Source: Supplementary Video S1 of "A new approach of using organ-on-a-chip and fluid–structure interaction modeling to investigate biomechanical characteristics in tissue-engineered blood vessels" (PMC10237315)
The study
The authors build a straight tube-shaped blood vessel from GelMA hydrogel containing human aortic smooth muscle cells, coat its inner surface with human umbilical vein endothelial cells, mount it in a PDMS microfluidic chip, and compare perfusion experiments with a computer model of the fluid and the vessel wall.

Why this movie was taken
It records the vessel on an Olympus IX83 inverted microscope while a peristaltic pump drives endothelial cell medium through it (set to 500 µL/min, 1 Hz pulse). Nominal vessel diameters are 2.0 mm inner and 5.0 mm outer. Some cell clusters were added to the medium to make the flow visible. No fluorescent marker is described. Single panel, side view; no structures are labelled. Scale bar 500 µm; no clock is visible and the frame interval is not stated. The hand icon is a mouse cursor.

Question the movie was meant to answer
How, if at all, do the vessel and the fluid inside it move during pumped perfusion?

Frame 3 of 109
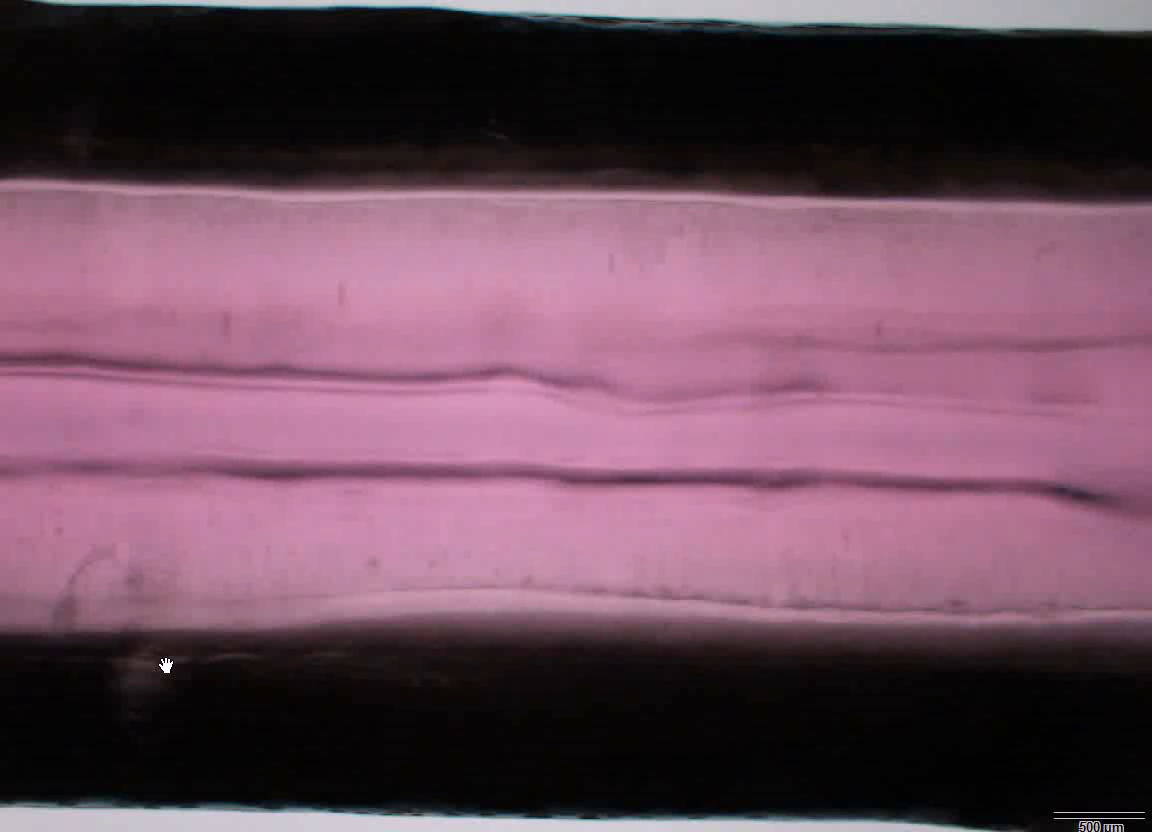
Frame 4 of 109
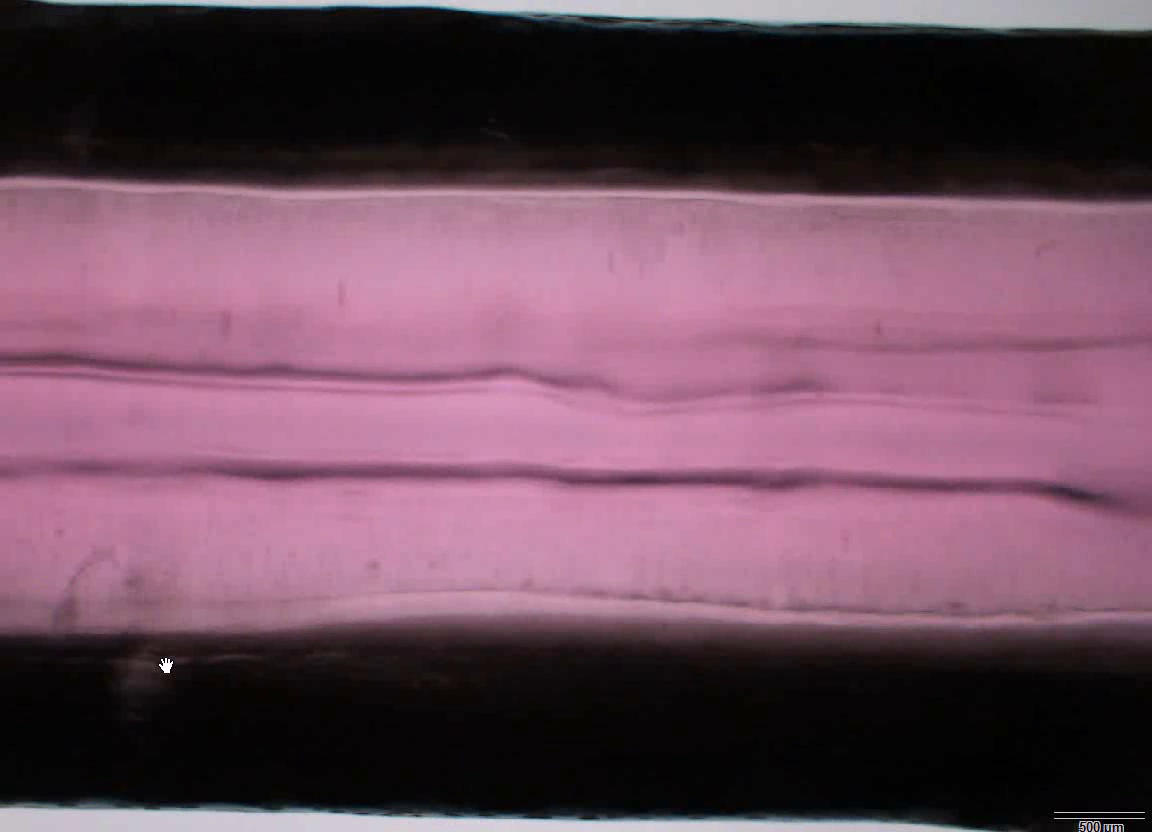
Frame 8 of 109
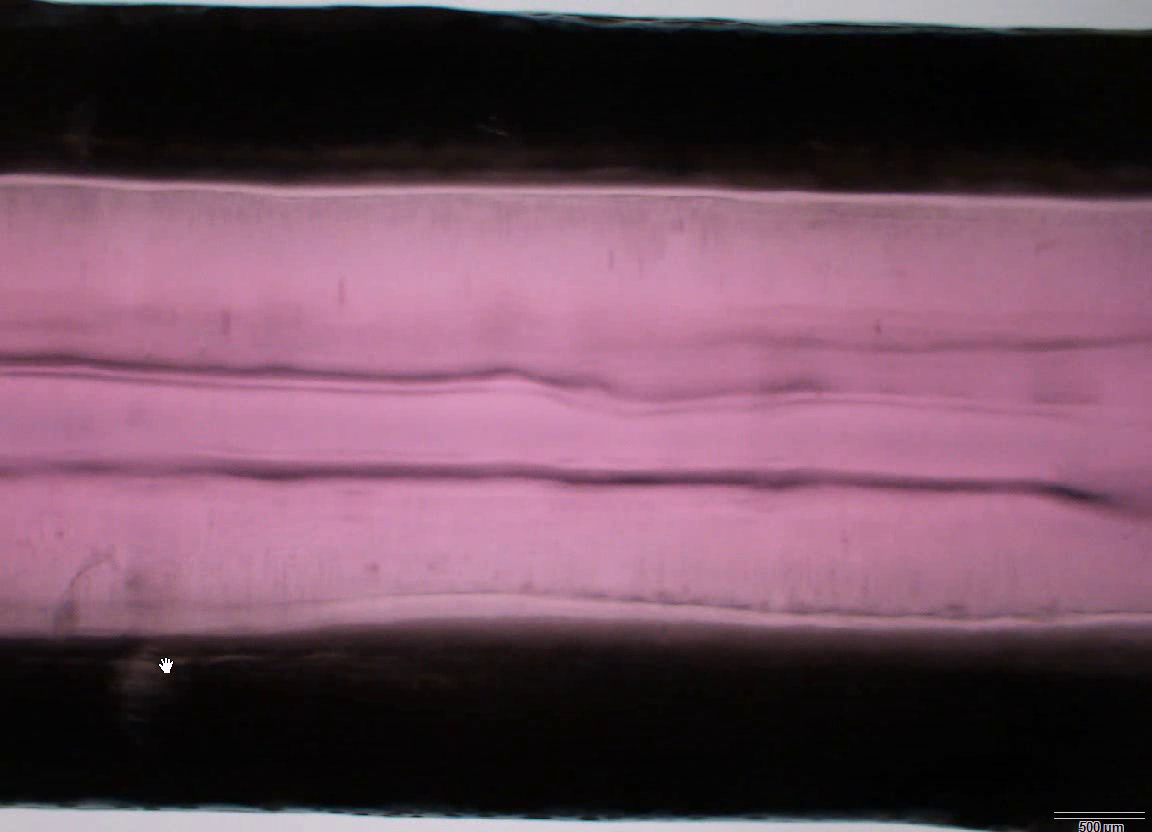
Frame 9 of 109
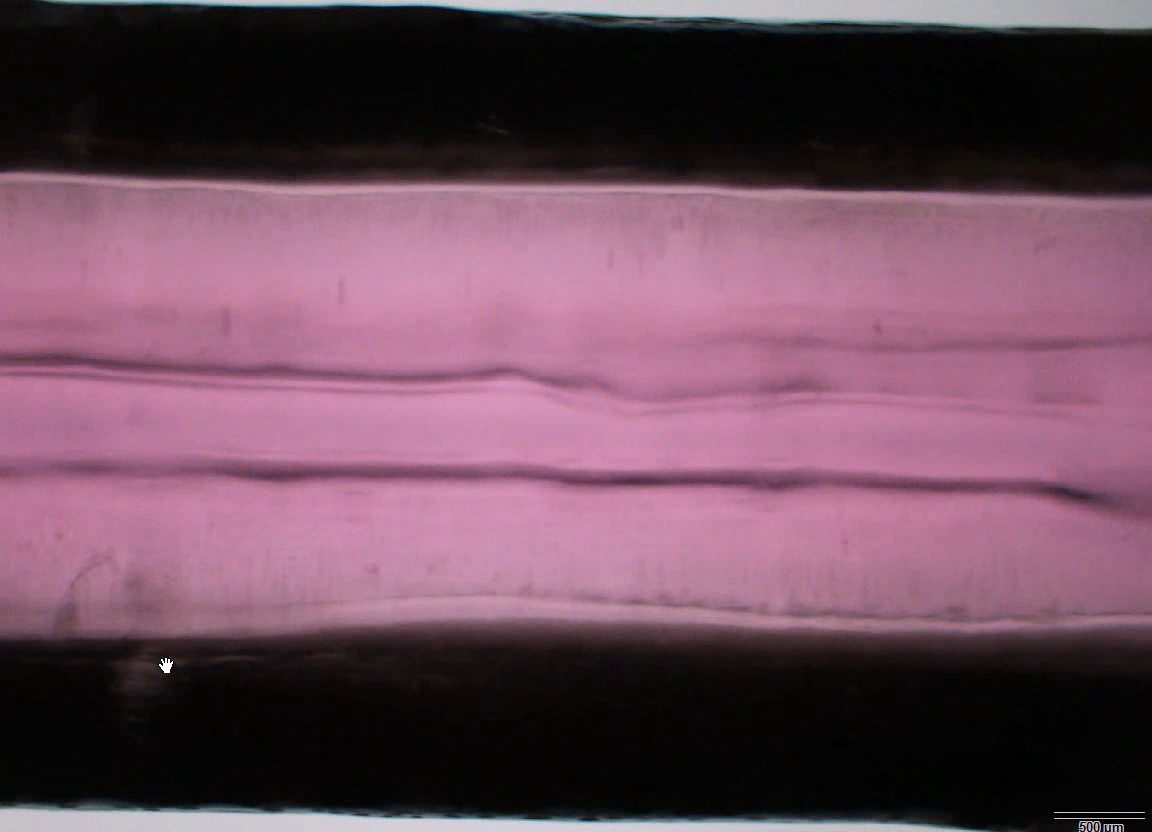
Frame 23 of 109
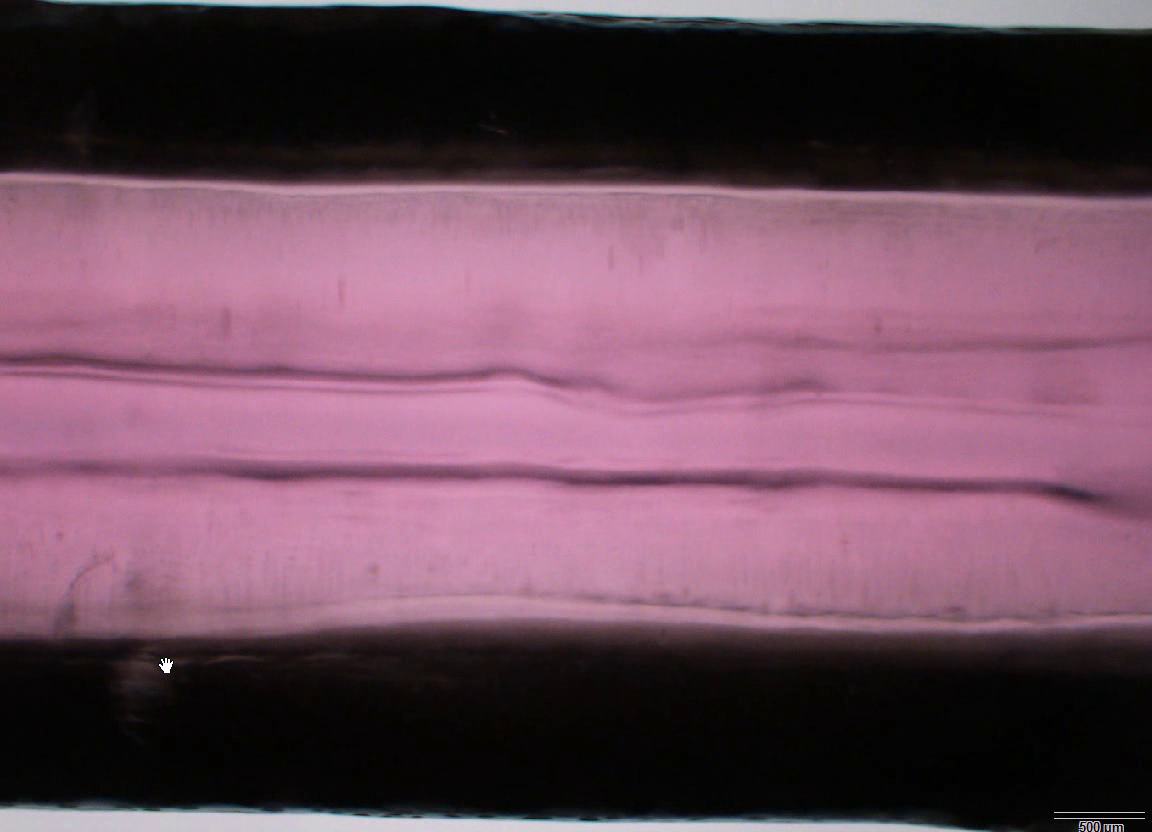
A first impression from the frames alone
The vessel may act as a cylindrical lens, so the apparent bore and its displacement may be magnified and the opaque bands may be optical rather than material. Seen: the apparent bore is about 2.4 mm against a nominal 2.0 mm, while the visible outer width is only about 4.3 mm against 5.0 mm. The bands are almost uniformly dark up to a sharp outer edge. The region outside lacks the tint of the medium, and the outer edge has a chromatic fringe. Known optics: if absorption or scattering in the wall made the bands dark, they should be darkest beside the lumen, where the light path through gel is longest, and brighten toward the outer edge. A gel cylinder in air or another lower-index surround instead refracts light from its flanks out of the objective and magnifies its interior sideways. Inference: magnification of about 1.2-fold would explain the bore. True inner motion would be about 29 µm instead of about 35 µm per side, so the outer-to-inner ratio would rise from one third to about 0.4. The expected ratio for an incompressible wall would fall from about 0.56 to about 0.47. Most of the apparent mismatch would vanish without water loss or chip restraint. The relative strain of about 3% would survive, but absolute displacements compared with the model would be too large. The luminal border cannot be only a refraction cutoff scaled to the outer edge, because it moves about three times as far as that edge.

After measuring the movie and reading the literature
Hydrogel vessel probably acts as its own lens
In this one movie, the black "walls" of a clear hydrogel vessel are probably refraction shadows rather than opaque tissue, and its channel and pulsing probably look too large because the tube acts as a cylindrical lens, though this has not been tested against an optical control.

Not tested: nobody imaged this vessel with index-matched liquid or OCT, and its outer medium and condenser aperture are unreported. The cause below is inferred from one movie of one vessel.

The movie shows a pulsating engineered vessel as a bright pink channel between two black bands. The first reader proposed that the tube is its own cylindrical lens. The evidence favours this, more firmly for the bands than for the size of the magnification.

The bands are not simply opaque wall. A line of sight through the axis also crosses gel, yet red light there is as bright as background, while the bands transmit at most 0.16% beyond 0.7 of the radius, for a wall path at most 1.5-1.8 times longer. They darken outward, the reverse of absorption. The paper's own fresh, unmatured gel sample looks clear (Fig 4A). A ray trace in air reproduces dark flanks if the condenser aperture is near 0.3; water does not.

Motion agrees in part. The luminal rims move 7-8 px and the outer edges about 2 px. Of 13 distinct flecks inside the bands, 11 move nearer to what the outer surface predicts than to what ordinary wall predicts, in both contractions. However, 12 of 13 move more than the surface prediction, and one clearly moves like wall. The bottom shadow moves less than a simple cutoff predicts. The luminal rim itself is a real border, since a pure cutoff would move about 1 px.

The bore is probably magnified. Standard optics gives a factor near 1.34 in air, not 1.2, so a designed bore/outer ratio of 0.40 should appear as 0.54; 0.53 (rim) to 0.56 (edge) is measured. For an incompressible wall, motion gives a factor of 1.40-1.42 by rim in 3 of 3 comparisons, but only 1.14-1.28 by half-level edges. All exceed one, but the number depends on which edge is tracked. A truly wide lumen with a restrained outer wall therefore stays possible, at about 20%.

If the factor is 1.34, the true bore is about 1.75-1.85 mm and luminal motion about 31 rather than 41 µm per side. Relative strain, 3.7% by rim, would not change and is close to Fig 6. The paper measures between apparent interfaces without mentioning refraction, and its plotted 2.14-2.22 mm does not match the scale bar.

Tube-imaging distortion is known, nearest in PMC12068014. What remains new is its effect on a pulsating hydrogel vessel's bore and excursion. Filling the outer chamber with medium, or opening the condenser, should make the bands vanish or narrow.

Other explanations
1. Uniformly opaque or scattering wall (about 3%). For: cells in the gel. Against: clear on axis, wrong radial darkness profile, transparent fresh sample. A wall that became opaque only at its sides during culture is not excluded by this test.
2. Bands refractive but bore nearly true size, i.e. a really wide lumen with low outer motion from restraint or water loss (about 20%). For: no independent cross-section; half-level edges give n as low as 1.14. Against: bore near the design value times 1.34; needs separate causes for size and motion.
3. Luminal border only a refraction cutoff (about 3%). For: cutoff predicted nearby. Against: rims move 7-8 px where a scaled cutoff moves about 1.1 px.
4. Chip mask or holder makes the bands (about 3%). Against: outer edges and most flecks pulsate; cursor -0.26 px and scale bar 0.03 px do not.
5. Compression or repeated frames: repeats exist, but null motion is 0.1-0.25 px.

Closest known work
Nearest: PMC12068014 (opened, passages): microscopy inside a glass tube, motivated by lumen-based organ chips; the curved wall's main aberration is astigmatism. Same: curved tube and index mismatch. Differs: restores sharpness; no bore or pulsation bias.
PMC11501174 (opened, passages): particles seen through a cylindrical capillary become lines. Differs: rigid glass, no diameters.
PMC7002330 (opened, passages): index-matched vascular flow phantom. Same remedy; differs: rigid, no wall motion.
PMC7591486 (opened, passages): the method the source cites for its vessel; outer diameter by stereoscope, lumen from histology and mass conservation.
Left as new: applying this known optics to the bore and wall motion of a pulsating hydrogel vessel. My 10 searches matched titles and abstracts only, so absence elsewhere is not shown.

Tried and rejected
Particle elongation as a sign of astigmatism: 1.8 near the upper wall, 1.3 lower, 0.2 in the centre; moving clusters too faint: not used. First fleck count, 29 of 31 patches, double-counted features and accepted poor nulls; replaced by 11 of 13 distinct flecks. First search window too small for the largest contraction; widened. Water as surround bends light by at most about 0.15 across the wall even at n=1.37, too little. A full radial displacement map failed for lack of texture. My earlier claim of a precise index of 1.40 is withdrawn: other edges give 1.14-1.28.

